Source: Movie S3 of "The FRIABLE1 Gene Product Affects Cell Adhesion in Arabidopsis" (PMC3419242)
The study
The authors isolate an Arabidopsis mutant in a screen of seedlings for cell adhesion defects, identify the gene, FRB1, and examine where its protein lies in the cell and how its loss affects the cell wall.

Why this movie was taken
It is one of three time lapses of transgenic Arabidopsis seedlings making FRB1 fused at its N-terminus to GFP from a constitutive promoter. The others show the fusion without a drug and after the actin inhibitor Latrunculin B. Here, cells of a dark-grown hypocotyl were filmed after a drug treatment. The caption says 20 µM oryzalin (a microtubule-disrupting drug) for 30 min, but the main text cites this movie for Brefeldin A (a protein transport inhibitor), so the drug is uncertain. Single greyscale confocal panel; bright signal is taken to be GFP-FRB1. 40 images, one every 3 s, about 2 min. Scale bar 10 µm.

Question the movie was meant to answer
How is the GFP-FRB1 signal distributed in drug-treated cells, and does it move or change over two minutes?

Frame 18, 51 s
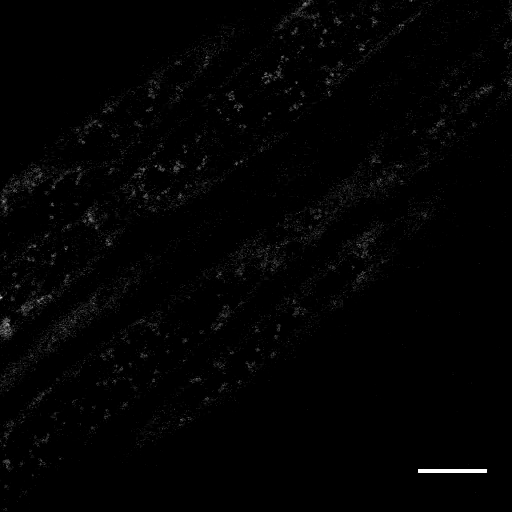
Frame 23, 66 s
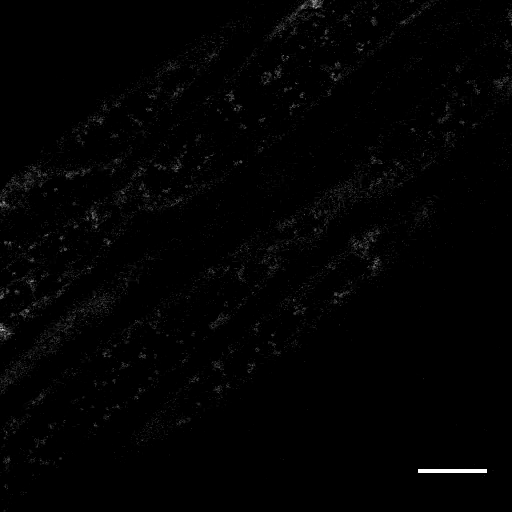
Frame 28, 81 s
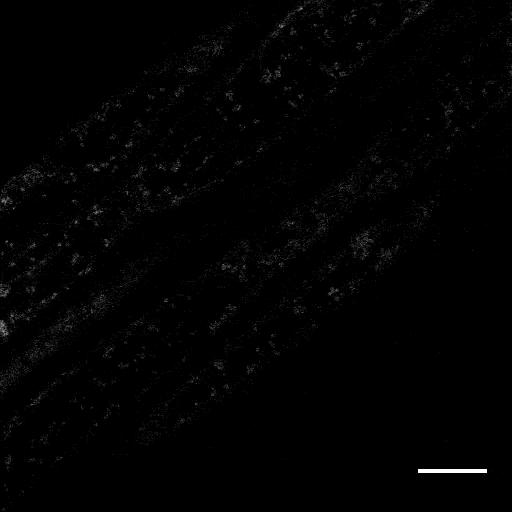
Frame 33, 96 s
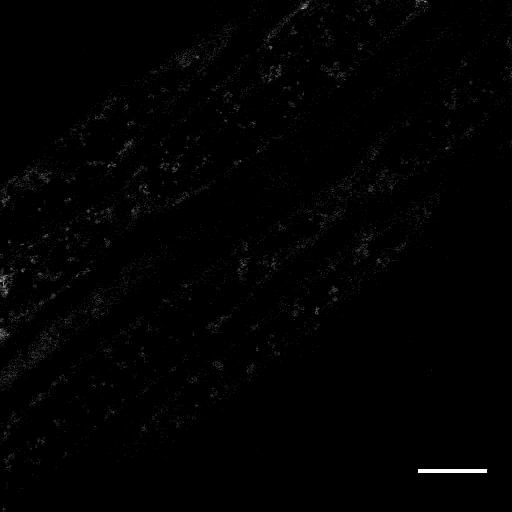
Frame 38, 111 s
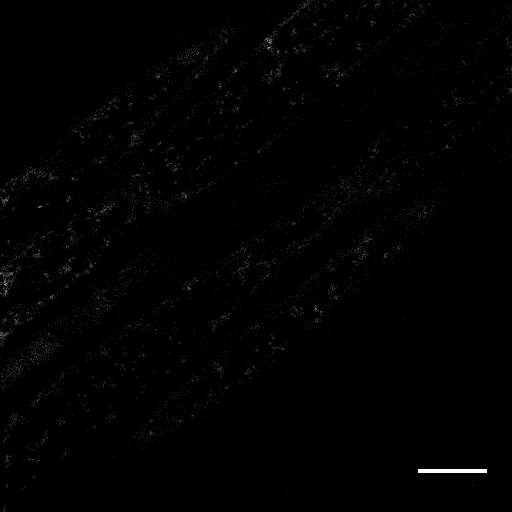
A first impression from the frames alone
One-way lane delivers Golgi stacks to a bend and holds them there while nearby clusters stay put. Seen: bright GFP-FRB1 bodies repeatedly advance in the same direction along one edge (51-57, 69-84 and 96-105 s), and the bend becomes the brightest spot in the cell. Clusters a few micrometres away change much less. Known: plant Golgi stacks run on actin by myosin and can pause near ER. Inferred: a persistent actin bundle ends or turns at the bend, where stacks detach or are captured faster than they leave. Directed delivery to a holding site in drug-treated cells would be worth explaining, whichever drug was used.

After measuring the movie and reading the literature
Golgi flow along an edge crowds a bend
In one drug-treated plant cell (1 of 1 bend studied), bright Golgi-like bodies flow mostly one way along the edge and crowd where the path turns, but the crowd is only seconds old when the movie ends, so nothing shows they are held there.

Whether Golgi bodies are held at this bend cannot be told: the movie ends 6-9 s after the last large arrival, and no actin marker, ER marker or z-stack exists. What can be told concerns one lane and one bend in one cell.

Golgi bodies in plant cells ride the streaming cytoplasm along actin. Along the upper edge of this cell the kymograph shows about three main tracks towards the bend, at 0.25-0.8 µm/s, slowing at the turn. Net flow is directional in frames 18-40 (p = 0.01) but not in frames 1-17. 'One-way' is softer than it looks: automatic linking gave 3:3, 6:1 or 4:1 tracks towards and away depending on the gate. Nor is the lane unusual. A score this large occurs in 8 of 130 segments here and 5 of 35 in the untreated movie, against 0 of 66 under Latrunculin B.

The bend brightens about tenfold in raw counts while the image bleaches and nearby clusters keep their corrected intensity. Drift is under 1 µm. The crowd is real, but late. One bright bolus carries roughly half of the gain and arrives at 108-111 s. An earlier body did not stop at the bend: it arrived at 96 s and was 1.8 µm further round it at 111 s. A return limb then lights up, forming a hairpin. That suggests material turning and travelling on, but the outward direction is not significant (p = 0.06; onset order p = 0.60), and a strand entering focus would look alike. Static clusters did not lose sharpness, which argues against a field-wide focus change only.

Late brightening is not confined to this bend: 7 of 13 bright late spots rose threefold or more here, 2 of 11 in the untreated movie and 0 of 10 under Latrunculin B. Crowding thus needs no drug and fits actin-driven movement. It is more frequent in the treated field, but with one field per condition no drug effect can be claimed.

The source paper reports motile compartments in strands but no lane or crowd; Figure 5D shows BFA aggregates, and Figures S4 and S5 concern complementation and a blot. The drug remains contradictory between legend and text. Acto-myosin Golgi movement and organelles turning on curved actin bundles are published.

I conclude: known streaming with a transient crowd at a turn (about 70%); capture about 10%, focus about 12%.

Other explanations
1. Capture or detachment at an actin bundle end (the first reader): about 10%. For: net gain until 117 s. Against: no residence time, about half the gain is one bolus, an earlier body passes the turn.
2. Crowd or strand rising into focus: about 12%. For: single plane; strand shape changes in frames 29-40. Against: bodies are tracked in; sharpness of cluster A (0.86 to 0.93), cluster B (0.89 to 0.93, one dip to 0.70) and the cell region (1.17 to 1.42) does not drift in a way that would single out the bend. This does not exclude a local rise at the bend; no z-stack.
3. Drug-related aggregation: about 7%. For: 7 of 13 late spots against 2 of 11 untreated; Figure 5D shows BFA aggregates. Against: an untreated crowd occurs too; drug identity is contradictory.
4. Bleach-correction artefact: below 1%; raw signal rises as well.

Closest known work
Nearest opened: PMC3953408 (passages), mitochondria turn around along circular F-actin bundles in Arabidopsis root hairs (19 on a loop in 16 s). Same: organelles round a bend in a streaming lane. Differs: mitochondria, root hairs, actin labelled; no crowd in the passages read.
PMC8514473 (opened): Golgi movement is acto-myosin dependent; controls 0.72 µm/s in tobacco, similar to or faster than here.
PMC5853478 (opened): Golgi bodies move along actin, myosin-dependent; cites Nebenführ 1999 on stop-and-go Golgi movement (PMC59480 not in the open collection; title only).
PMC13680970 (opened): linear, wiggling and stop-and-go organelle motion in tobacco.
PMC3419242 (source, opened): movement within strands only.
Left as new: at most one example of Golgi bodies briefly crowding at a turn; no new principle.

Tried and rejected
Duplicate frames, drift, saturation and bleach correction as causes: rejected. Ordered outward wave on the return limb: not significant; bins at 3-5 µm also hold resident bodies. Lower edge of the same cell: no net direction (p = 0.61); one S1 lane: no net direction (p = 0.37) although bodies visibly move both ways, so the test finds net flow, not motility; the wider S1 scan does find directional segments. First lane scan for Latrunculin B returned invalid values from a duplicated path point; discarded and rerun without them. Automatic linking gave gate-dependent direction counts. Searches for oryzalin or BFA with Golgi crowding gave no closer match.

